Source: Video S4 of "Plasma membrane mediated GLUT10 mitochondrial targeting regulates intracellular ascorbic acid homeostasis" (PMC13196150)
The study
The authors ask where the transporter GLUT10, which carries the oxidised form of vitamin C, is located inside cells, how it moves between compartments, and whether oxidative stress affects this. They use cultured aortic smooth muscle cells and 293T cells.

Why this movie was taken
It is an enlarged view for following GLUT10 and mitochondria at short intervals in living cells under oxidative stress. Rat aortic smooth muscle A10 cells co-express GLUT10/GFP (green; GLUT10 tagged with GFP) and Mito/dsRed (red; dsRed with a mitochondrial targeting sequence, marking mitochondria). The cells were treated with 100 µM hydrogen peroxide; the time since it was added is not stated. Single panel, live confocal imaging, scale bar 5 µm. The caption gives one image per second for 171 s, but the clock printed in the frames runs from 0 to 14 min 57 s over about 429 distinct frames (about 2 s each), so the true timing is uncertain.

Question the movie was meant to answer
How do the GLUT10/GFP signal and the mitochondria each move over time, and what is their position relative to each other?

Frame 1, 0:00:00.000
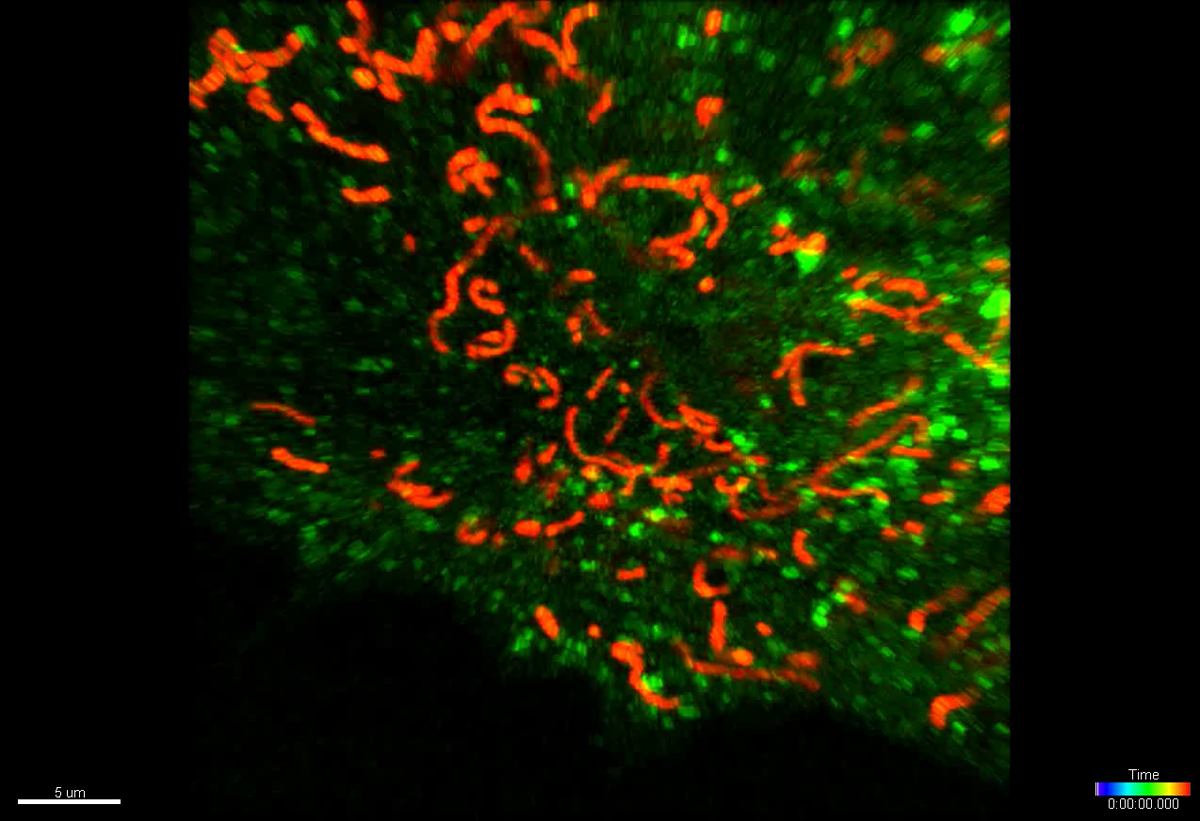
This A10 aortic smooth muscle cell is carrying GLUT10 on many small membrane compartments here, and most are separate from its mitochondria. The field is the cytoplasm between the nucleus and the cell margin; the study's wider view of the same cell shows the densest GLUT10 beside the nucleus, just outside it. GLUT10 transports dehydroascorbic acid, the oxidised form of vitamin C, which can be reduced to ascorbate inside a compartment. Loss of GLUT10 causes arterial tortuosity syndrome. Where it acts is disputed: in human fibroblasts it was found in the endoplasmic reticulum and not in mitochondria (PMC5578206). With peroxide already added, the movie asks whether GLUT10 carriers approach, touch or join mitochondria.

GLUT10/GFP marks submicron puncta out to the cell margin, plus a few larger, brighter bodies that may be endosomes, lysosomes or vesicle clusters. Mito/dsRed shows mitochondria as separate rods, hooks and near-rings, with a few longer or branched tubules. Such shortening and curling fits peroxide stress, but without a pre-treatment view it could be this cell's usual form. Some GLUT10 bodies abut mitochondria, one large one directly against a short mitochondrial cluster. Overlap at this resolution cannot separate contact from stacking in depth or insertion into mitochondrial membrane, and one frame says nothing about motion.

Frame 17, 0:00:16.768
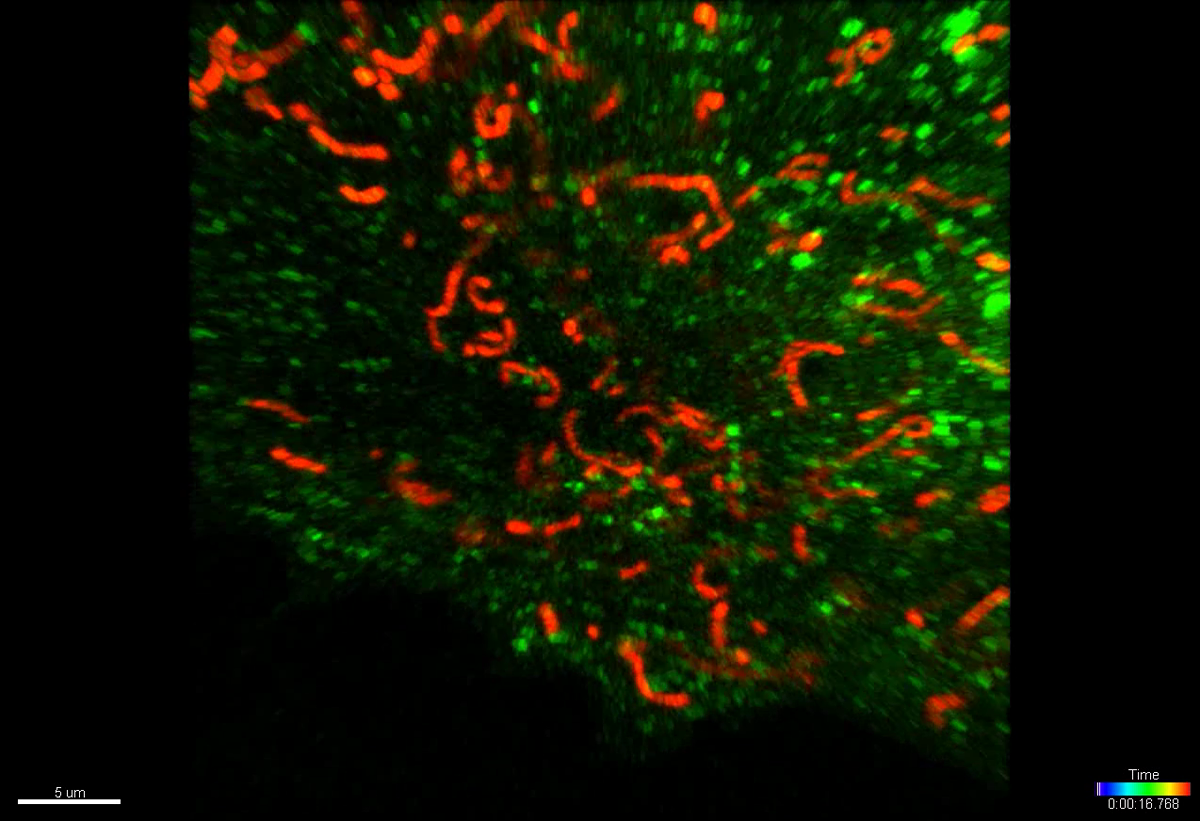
GLUT10 carriers turn over faster than the mitochondria, but not completely: across about 17 s by the printed clock, roughly a third of the small GLUT10/GFP puncta still have a punctum within 0.3 µm of their old place, twice what chance gives, and about 60% of the brightest bodies do. Most mitochondria keep their places and outlines. Part of the loss is detection noise and movement out of the thin section, since half the dim puncta already lack a partner in the next 2 s frame. Small vesicles probably combine diffusion with short motor-driven runs, whereas mitochondria are bulkier and often tethered to the cytoskeleton or ER.

Mitochondria still flex locally. One curved tubule in the central group swings its free arm over into an arch, and the long tubule beside a GLUT10 cluster tightens its crooked tip into a closed loop. Motor pulling or cytoskeletal drag could do this; these frames do not tie it to peroxide.

The large GLUT10 body stays against its short mitochondrial cluster, and bright GLUT10 bodies remain beside the looping tip. Lasting proximity fits tethering or shared confinement, but shows no transfer of GLUT10. Many mitochondria fade together as others sharpen, suggesting a focal shift rather than fission or loss.

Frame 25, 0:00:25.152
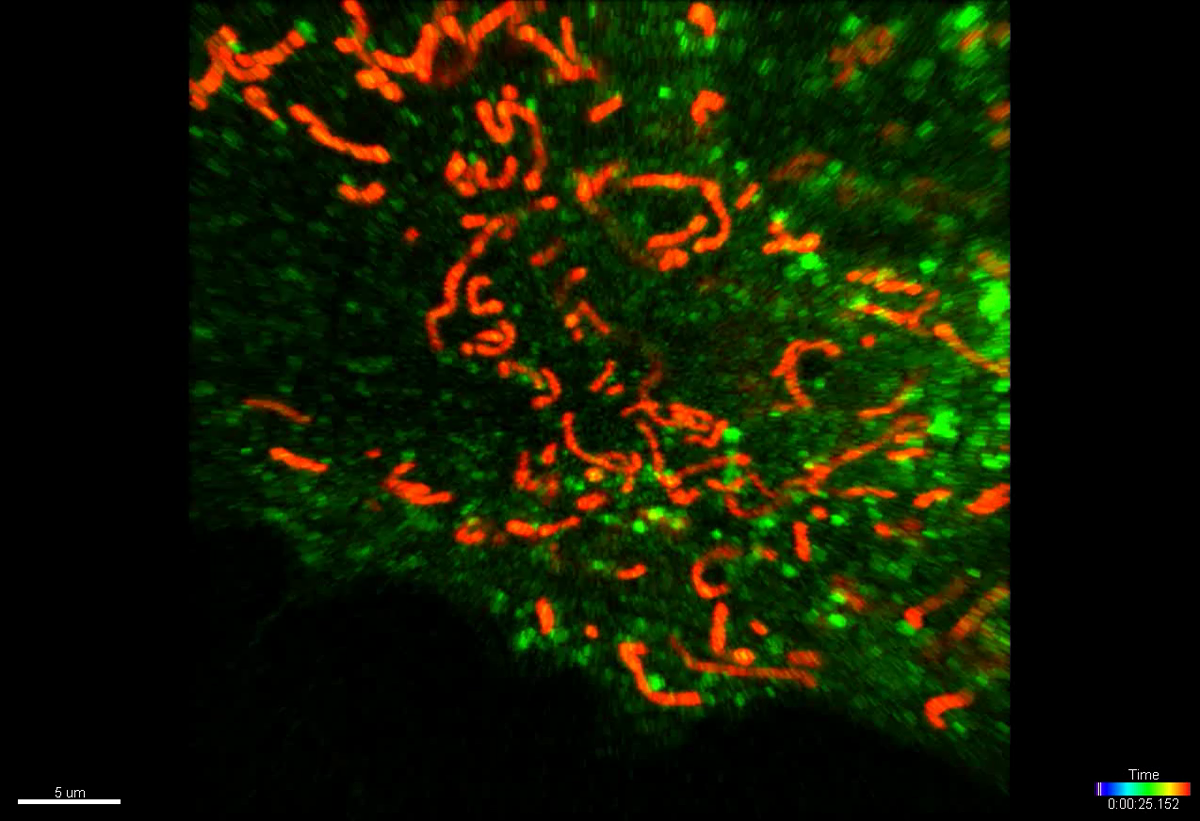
Mitochondria in this cell are more continuous than a single optical section suggested: focus has moved in depth, mostly in the last few seconds, and pieces that looked separate now join. The hook near the upper group runs into a long arch, and a faint tubule near the cell margin is now a full rod. Fusion is unlikely, because many sharpen together while those on the opposite side blur. This weakens my first reading of mostly separate mitochondria, and with it the case for peroxide-driven shortening.

Mitochondria at the far margin scarcely move, so they look anchored. The C-shaped one rounds slightly, a local flex; the tight loop is no longer resolved, so uncurling cannot be judged.

Small GLUT10 carriers again rearrange, though defocus adds to that turnover. The large GLUT10 body stays beside its short mitochondrial cluster, and another stays at the tip of the central group. These pairings probably reflect tethering or crowding; nothing shows GLUT10 entering mitochondria.

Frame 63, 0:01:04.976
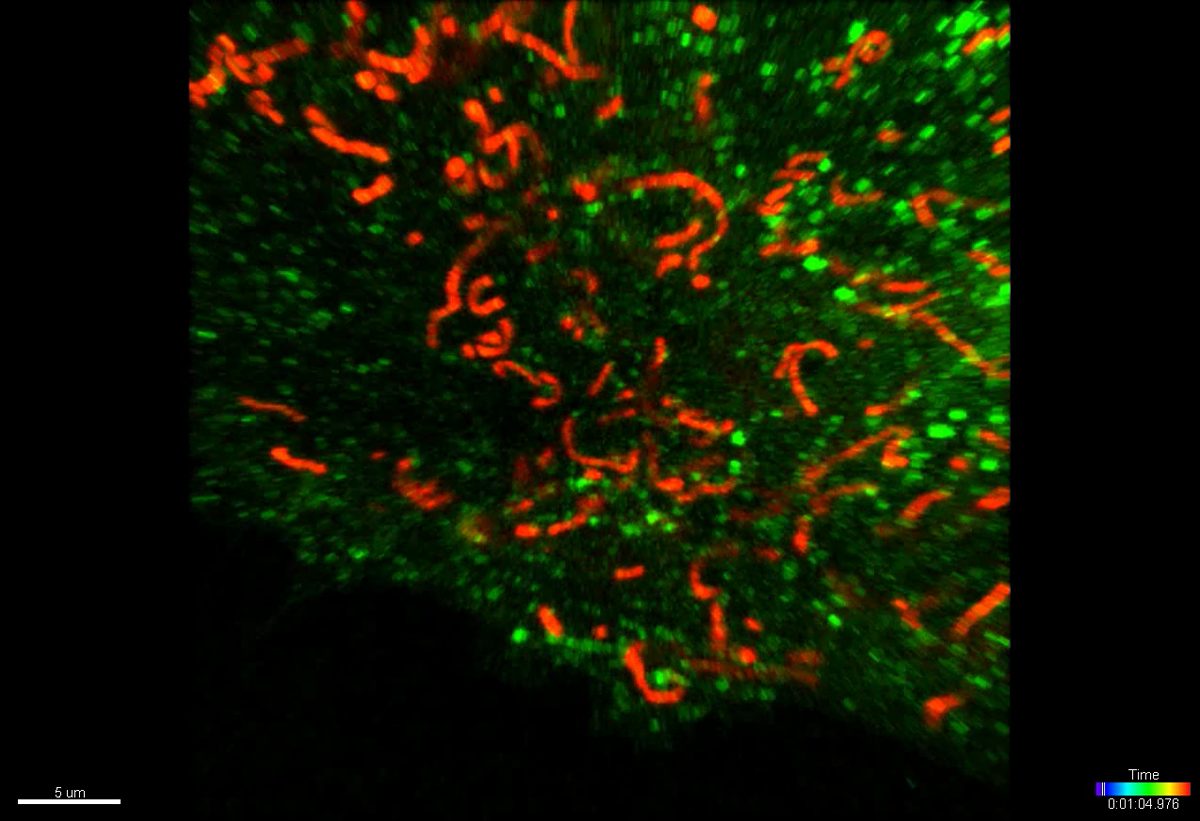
GLUT10 bodies and mitochondria keep several of their pairings while the focal plane sweeps one way to about 38 s and then back past its start. The arched mitochondrion closes into a near-complete loop and then reopens, and the far side of the cell blurs before sharpening into separate rods and GLUT10 puncta. That reversal fits a curved organelle crossing the section, not fusion followed by fission.

The large GLUT10 body stays against its short mitochondrial cluster throughout, and another stays at the tip of the central group. Persistence across depths makes chance stacking less likely and favours tethering or shared confinement. The L-shaped mitochondrion near the lower cell margin bends toward a cup, with a GLUT10 body in its angle, though tilt may contribute.

The C-shaped mitochondrion curves around a round, unlabelled space, perhaps a vacuole or lipid droplet; the rounding I called a flex may be a depth effect. Small GLUT10 carriers cannot be tracked across these gaps.

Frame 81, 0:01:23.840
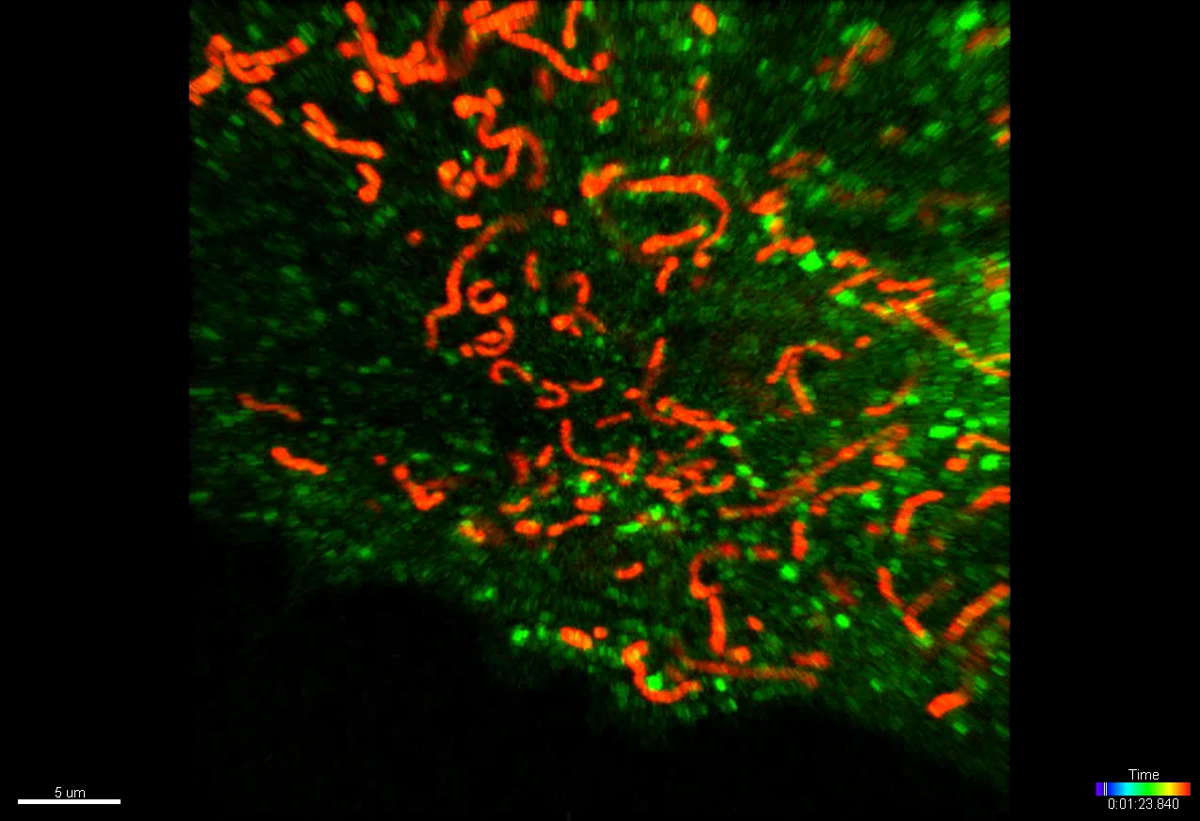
Several GLUT10 bodies hold their place beside mitochondria while the optical section shifts in depth again, so these pairings now look more durable than chance passing. The large GLUT10 body stays against its short mitochondrial cluster, another stays at the tip of the central group, and one still sits inside the cup-shaped mitochondrion at the cell margin. Tethering or crowding could each explain this, and neither requires GLUT10 to enter the organelle.

The depth shift sharpens the central mitochondria and blurs those opposite, so the arch's apparent closing and the longer diagonal tubule need not mean fusion. Against this, one short rod in the upper group bends into a hook while its neighbour stays sharp and still, and another near the margin swings round to lie beside a small fragment. These look like real local movements, probably cytoskeletal pulling. Small GLUT10 carriers still cannot be matched individually.

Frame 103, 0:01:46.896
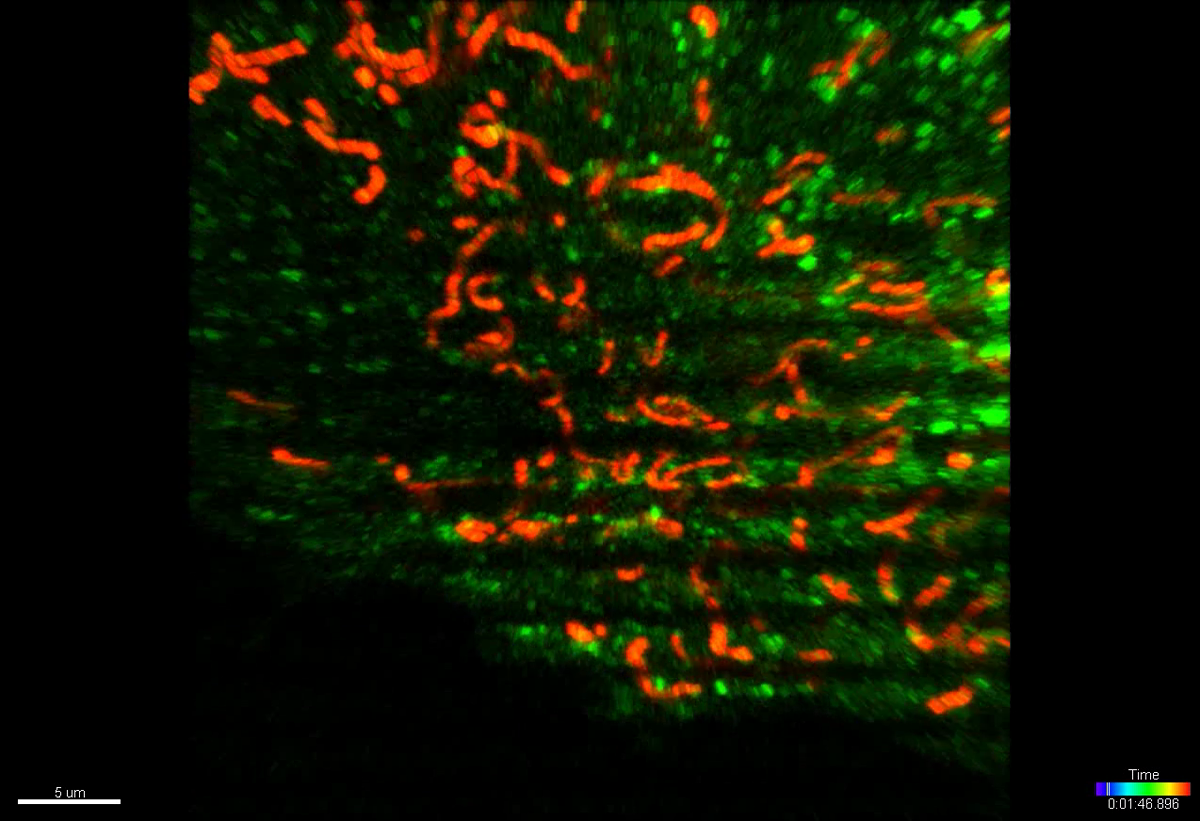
The mitochondria keep reshaping locally and show no convincing fission. The long diagonal mitochondrion bends its inner end into a hook about a third of the way through this interval and holds it for several seconds while its neighbours stay sharp and in place. In the upper group, a tightly coiled mitochondrion opens out, its curled arm becoming a straighter tubule reaching away from the coil. Such movement of one end fits cytoskeletal pulling or release of bending strain, though tilt may contribute.

The sudden breakup of many mitochondria in the last frame is not peroxide-driven: gaps fall in parallel bands that dim GLUT10/GFP and Mito/dsRed together, and the wider view of the same cell is striped across its full width at that moment, as a focus or position disturbance during scanning would do.

The large GLUT10 body remains against its short mitochondrial cluster. The body at the central group's tip stays until the banding hides that area, while the one in the cup-shaped mitochondrion's angle is still visible, dimmer, in the banded frame. Nothing here shows GLUT10 transfer.

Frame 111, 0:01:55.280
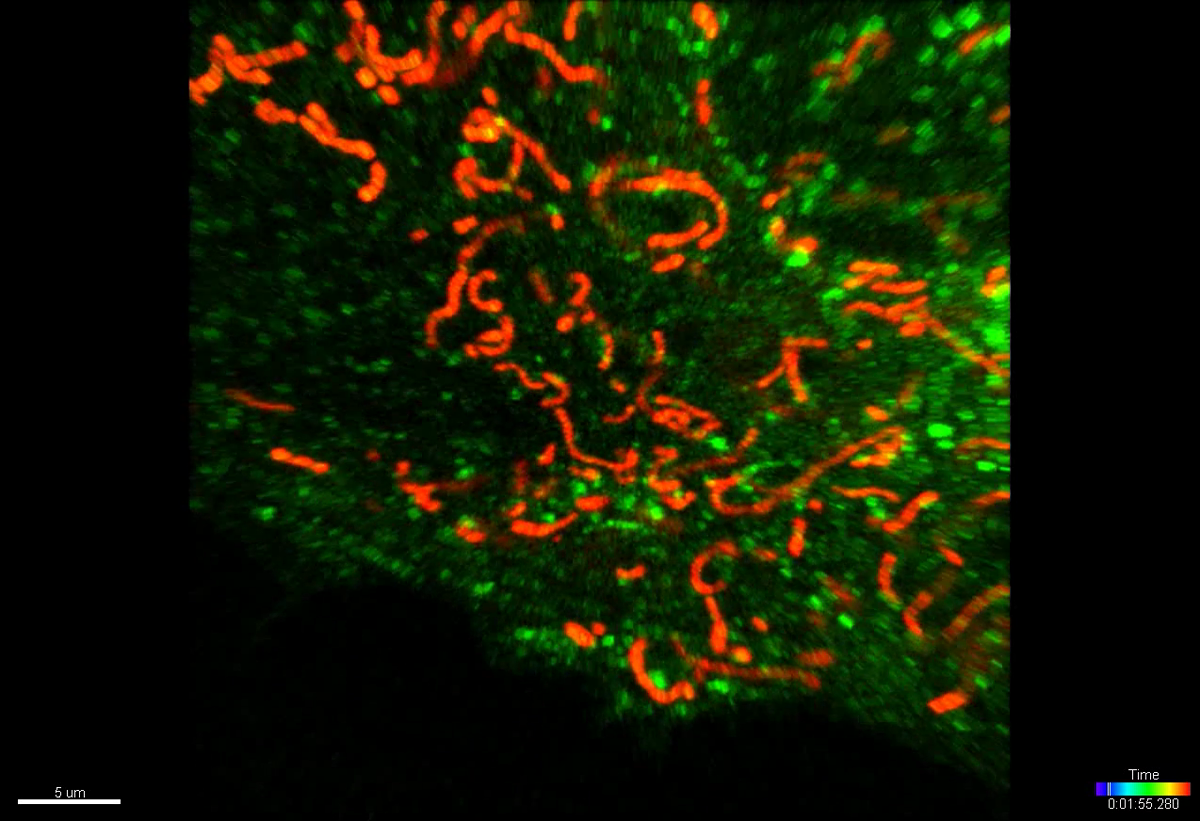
The mitochondria are continuous again about 2 s after the banding, which confirms that the apparent breakup was not peroxide-driven fission. The long diagonal mitochondrion returns with its inner-end hook intact, so that bend outlasts the disturbance. Near the lower margin, a hooked mitochondrion looks more tightly curled and narrows where the hook meets its straight stem. This could be a constriction, but a tilt in depth would look the same and no separation is visible.

GLUT10 pairings also survive, but one is shifting. The large GLUT10 body moves inward by roughly half a micron, from the outer end of its short mitochondrial cluster to beneath the rod, staying in contact. A tether that can slide along the mitochondrion would allow this; so would a body rolling in the same small space. GLUT10 bodies sit at the central group's tip and inside the cup-shaped mitochondrion at the margin. A faint GLUT10 arc lies within the diagonal mitochondrion's hook after the banding clears; it may be a membrane tubule or aligned vesicles. None visibly enters a mitochondrion.

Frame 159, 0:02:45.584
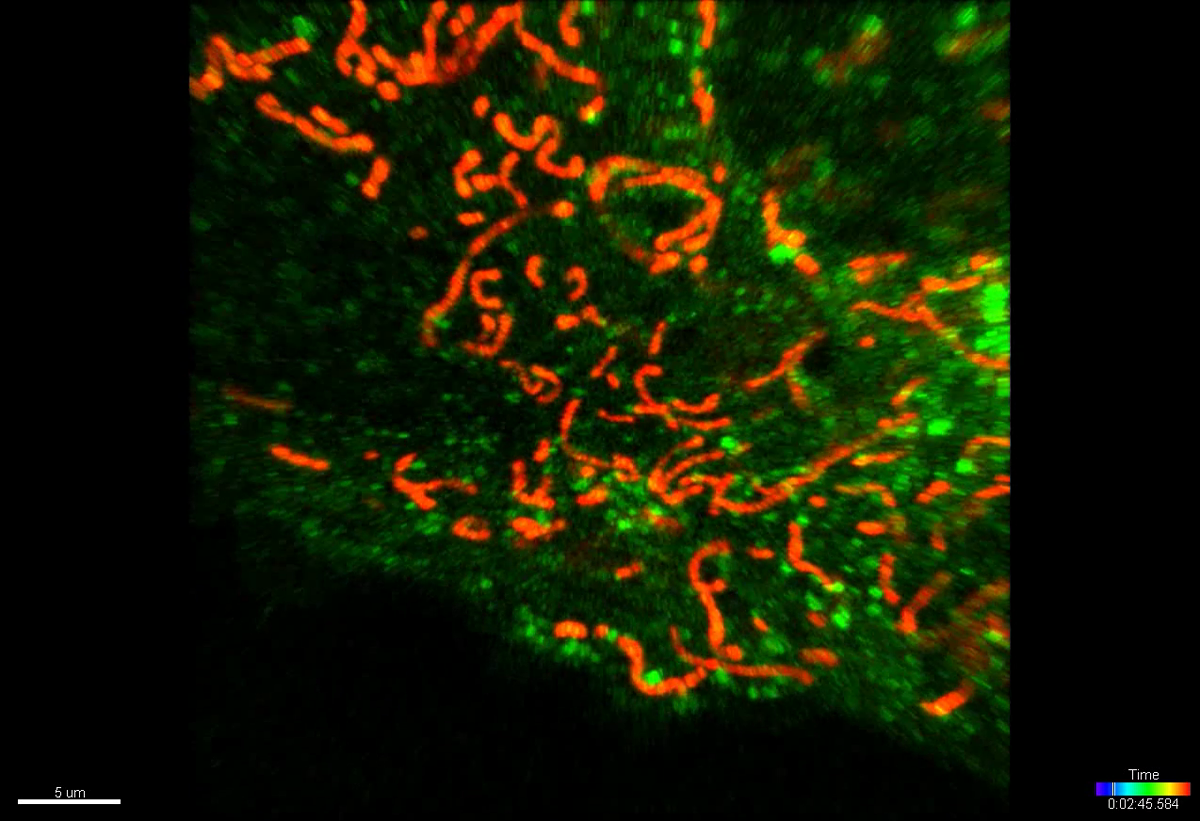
Two mitochondria in this cell now look as if they have divided, the best candidates for fission so far. The thin tubule descending through the central group separates about a third of the way through the interval: its upper part curls toward a ring, while the lower stem remains apart. Nearby, a J-shaped tubule loses its upper arm late on, and the new end of the remaining piece rolls into a hook. The gaps persist while neighbouring mitochondria stay sharp, and recoil of the ends fits severing under tension. In other cells DRP1 performs this cut, but a thin bridge out of focus remains possible, and peroxide cannot be blamed without a control.

The straight upper-group tubule buckles into waves. The hooked mitochondrion near the margin is continuous with its stem again, so its earlier narrowing was probably tilt.

The large GLUT10 body stays in contact with the short cluster but shifts by about 0.9 µm, ending under the middle of a rod that itself moves only about half as far, so it goes on sliding along its partner. Another GLUT10 body stays in the cup-shaped mitochondrion's angle even as one arm swings outward, favouring attachment over simple crowding, and one keeps near the central group's tip. No GLUT10 body clearly marks either break.

